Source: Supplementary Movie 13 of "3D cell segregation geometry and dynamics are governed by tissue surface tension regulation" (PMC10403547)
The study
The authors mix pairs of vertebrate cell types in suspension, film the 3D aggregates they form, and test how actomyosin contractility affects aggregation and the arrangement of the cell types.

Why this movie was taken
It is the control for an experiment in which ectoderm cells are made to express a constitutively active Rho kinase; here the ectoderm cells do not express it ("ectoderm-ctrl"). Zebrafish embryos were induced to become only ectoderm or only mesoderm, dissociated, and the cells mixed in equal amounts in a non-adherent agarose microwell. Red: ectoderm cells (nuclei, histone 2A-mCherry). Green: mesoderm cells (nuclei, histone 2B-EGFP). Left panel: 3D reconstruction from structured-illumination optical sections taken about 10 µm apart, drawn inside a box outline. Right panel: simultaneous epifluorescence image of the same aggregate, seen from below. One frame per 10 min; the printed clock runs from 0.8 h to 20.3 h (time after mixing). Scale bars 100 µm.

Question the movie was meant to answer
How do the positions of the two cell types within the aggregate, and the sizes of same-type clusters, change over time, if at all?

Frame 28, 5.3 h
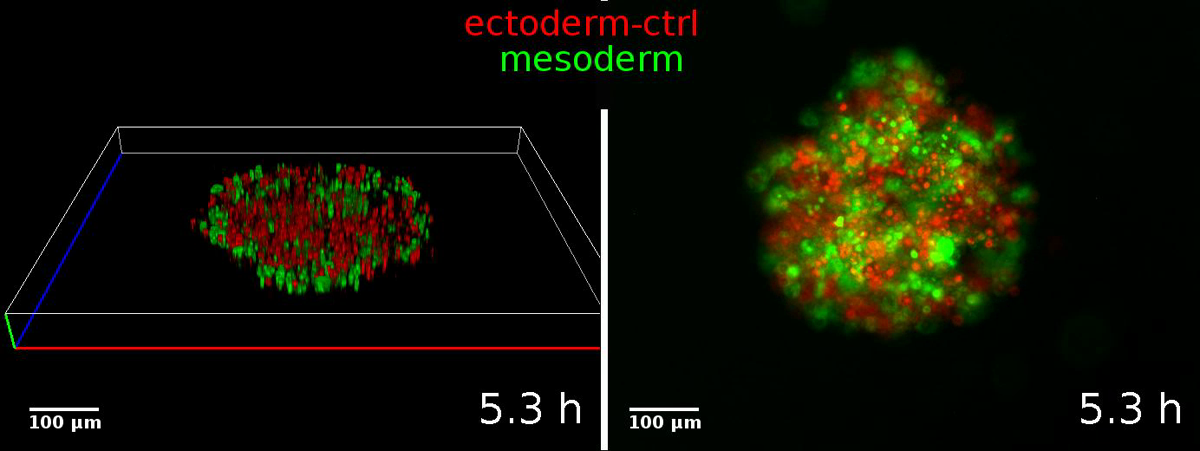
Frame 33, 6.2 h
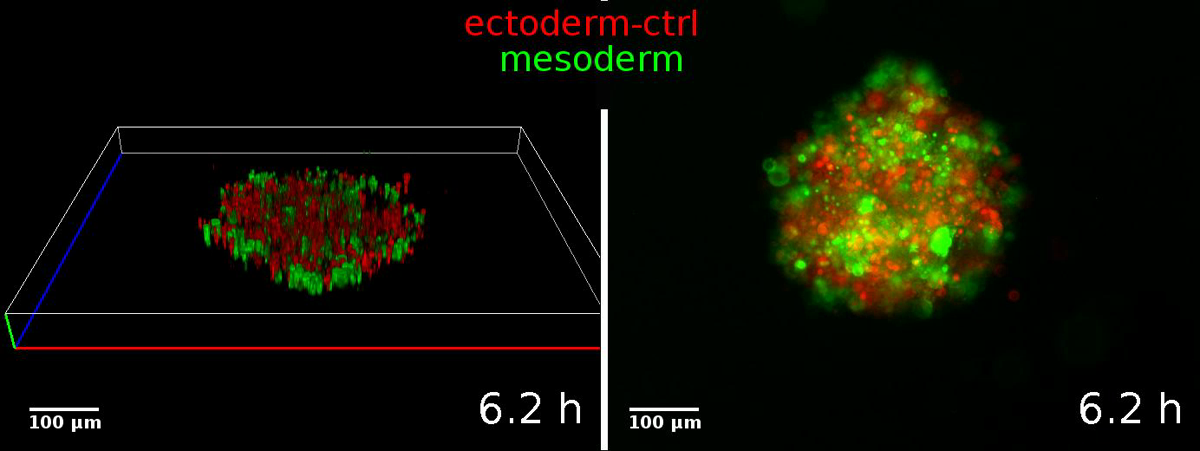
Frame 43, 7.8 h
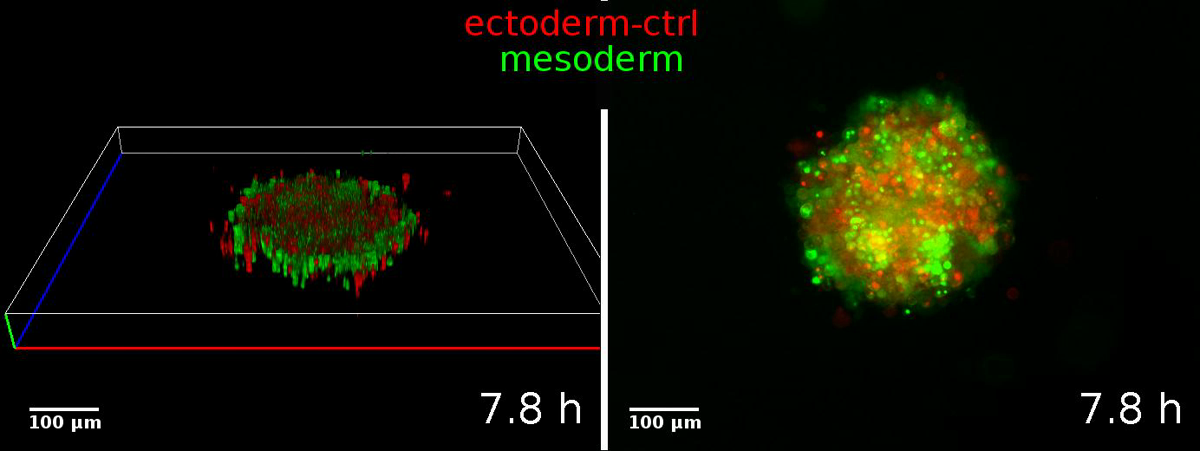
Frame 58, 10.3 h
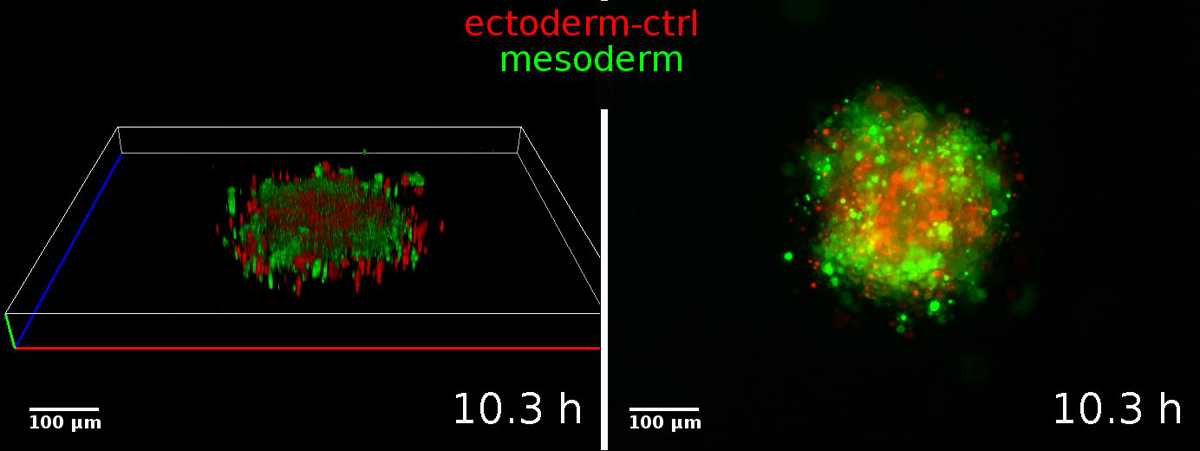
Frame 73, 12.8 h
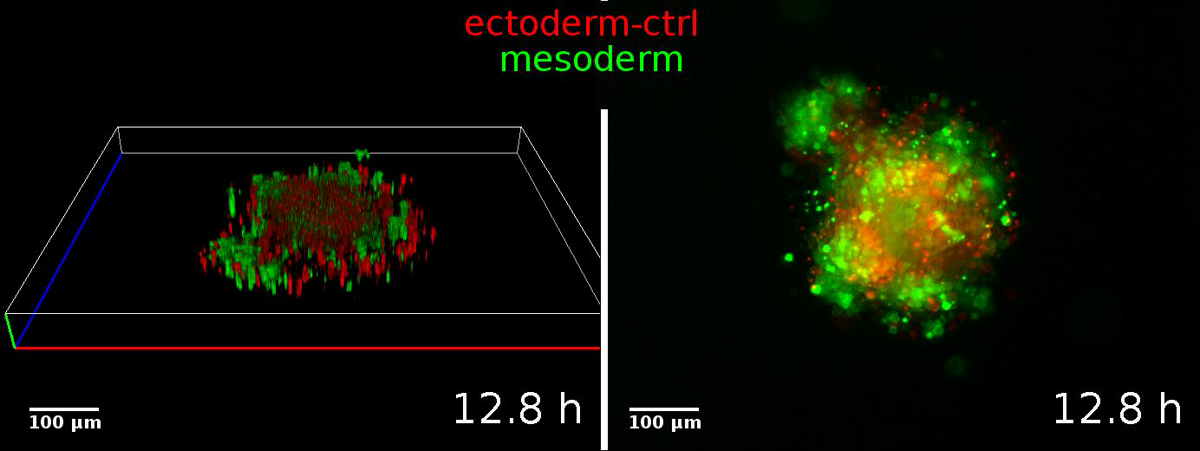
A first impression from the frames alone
Mesoderm film seems to cover the top, then clears as mesoderm gathers into a lobe and rim clumps, as if engulfment began and then reversed. Seen: mesoderm signal spreads across the reconstructed top from about 6.8 h and is strong at 8 to 9.7 h. An ectodermal patch then opens within it at about 10.2 h, and most of the top reads as ectoderm by 11.3 to 12 h. Over the same 1 to 2 h a mesoderm-dominated lobe bulges out (10.8 h onward) and rim mesoderm breaks into clumps. Established: simple tension-driven sorting moves toward stable full or partial engulfment. Inference: a thin mesoderm layer may have spread and then retracted like a dewetting film, which would require mesoderm cohesion, or tension at the mesoderm-ectoderm interface, to rise with time, for example as the cells mature. The final capped state would then be reached through a more enclosed intermediate. My earlier notes treated the top signal and the lobe separately.

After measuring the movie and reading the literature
Green film over the aggregate is probably haze
The green layer that seems to cover and then leave the top of this mixed fish-cell ball lies where the 3D image has stopped showing individual cells, so it is probably an imaging haze rather than a tissue film, while the outer green cells really do gather into clumps and a side lobe.

When zebrafish ectoderm and mesoderm cells are mixed, the ectoderm ends inside and the mesoderm outside. The first reader saw mesoderm spread over the top of this control aggregate at 7-10 h and then retreat into a lobe and rim clumps, as though engulfment began and reversed.

What cannot be tested comes first. There are no raw optical sections, and the epifluorescence panel looks from below, so the far side of the aggregate is seen properly in neither panel.

The colour change is there in this one aggregate. The green share of the reconstructed centre goes from 0.27 to 0.48 and back to 0.31. It does not look like a tissue layer. Before compaction the centre shows separate nuclei with black gaps. By 6.3 h the gaps are gone, and by about 8 h contrast has halved and a red and green speckle remains, while the rim of the same rendering keeps its nuclei. At its greenest the centre is about half red, and it turns green again at 17.5-19 h although the lobe stays out.

The epifluorescence shows ordinary sorting. The centre slowly loses green while the reconstruction gains it, and the rim gains green and keeps it. Relative to the rim, the two panels disagree over time here (r = -0.31). They also fail to agree in Movie 11, where little changes, but they agree in Movie 10 (0.95) and Movie 14 (0.63). So the reconstruction can follow sorting, and I no longer claim that its colours are unreliable in general. I claim only that in this aggregate the central colour does not establish a covering.

The likely reason is an imaging limit. Sectioning used an Apotome and a 10x/0.3 NA objective, and structured illumination amplifies noise from out-of-focus light and does poorly at depth. This cause is inferred. Why the haze should lean green at 8-10 h is not explained, since the veil persists when the centre is red.

The lobe and the clumps are real. Following the green signal backwards from 12.8 h to 8.5 h, only 2% of lobe points came from the inner half of the bottom view, while centre points stayed inside. That favours a rim origin but does not follow single cells. Rim mesoderm becomes clumpy in 2 of 2 control epifluorescence movies, partly a rebound after compaction. The paper already describes outer mesoderm clusters and its figures show them.

I judge the film a probable artefact (about 70%), a change in core content about 15%, and a real film that withdraws about 10%. Light-sheet imaging from both sides at 6-13 h would settle it.

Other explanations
1) Transient mesoderm film on the far side that withdraws (about 10%). For: order of events fits; neither panel resolves the far side. Against: half red at peak, no nuclei, second return, lobe flow from the rim (flow is a bottom-view projection and cannot see far-side cells).
2) Real change of core content, mesoderm trapped and later expelled (about 15%). For: the central patch has the colour of the type the paper calls inside at late times in Movies 8 control, 10, 13 and 14; colour follows sorting in Movies 10 and 14. Against: in Movie 13 the epifluorescence centre loses green while the reconstruction gains it. In Movie 11 the paper calls the configuration inverted, and by eye the centre is red only in patches.
3) Unequal bleaching or gain (about 5%, may contribute). For: right-panel mean red falls 30 to 23 while green holds about 31-34. Against: the centre reddens again later without a matching right-panel recovery.
4) Tilt, drift or repeated frames: not supported; box fixed, centroid moves little and no repeated frames in Movie 13.

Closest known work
Nearest biology: PMC5450835 (opened): zebrafish ectoderm and mesoderm; mesoderm surrounds ectoderm in culture, with ectoderm surface occupation scored at 5 h. Same cells and end arrangement; no reversal in the passages read.
PMC7788919 (opened): mouse ES aggregates reverse their sorting with maturation by 48 h. Same idea of time-dependent sorting; different cells, full inversion, days.
Nearest for the artefact: PMC3720887 (opened): structured illumination amplifies shot noise from out-of-focus background and is weaker in deep imaging. Different instrument and sample.
PMC6189964 (not opened; abstract): dewetting of double-emulsion droplets, physical analogue only.
What is left as new: nothing firm; at most the time course of rim mesoderm becoming clumpy in 2 control aggregates, whose end state the paper already shows.

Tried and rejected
Results against or not helping my reading:
- Reconstruction and epifluorescence agree on centre-minus-rim colour in Movies 10 and 14, so my earlier wider claim that reconstructed colour is unreliable in general is withdrawn.
- Absolute epifluorescence centre share is itself a weak reference: it is anticorrelated with the reconstruction in Movies 13 (-0.29), 14 (-0.62) and 11 (-0.49), and 0.28 in Movie 10.
- Flicker at the peak is 1.75 times that of the resolved early frames, a weaker contrast than the sixfold one against epifluorescence.
- Frame-to-frame fine-texture correlation: centre and rim overlap at the peak, not used.
- 3-pixel autocorrelation did not show white noise; it rose in the centre.
- Rim contrast and gaps also fall in Movie 8 control; Movies 10 and 11 begin with few gaps.
- Early rim clumpiness was already high in loose aggregates (CV 0.3-0.5), so the later rise is partly a rebound.
- Optical flow follows bottom-view brightness, not identified cells.
First script stopped on a printing error and was rerun.

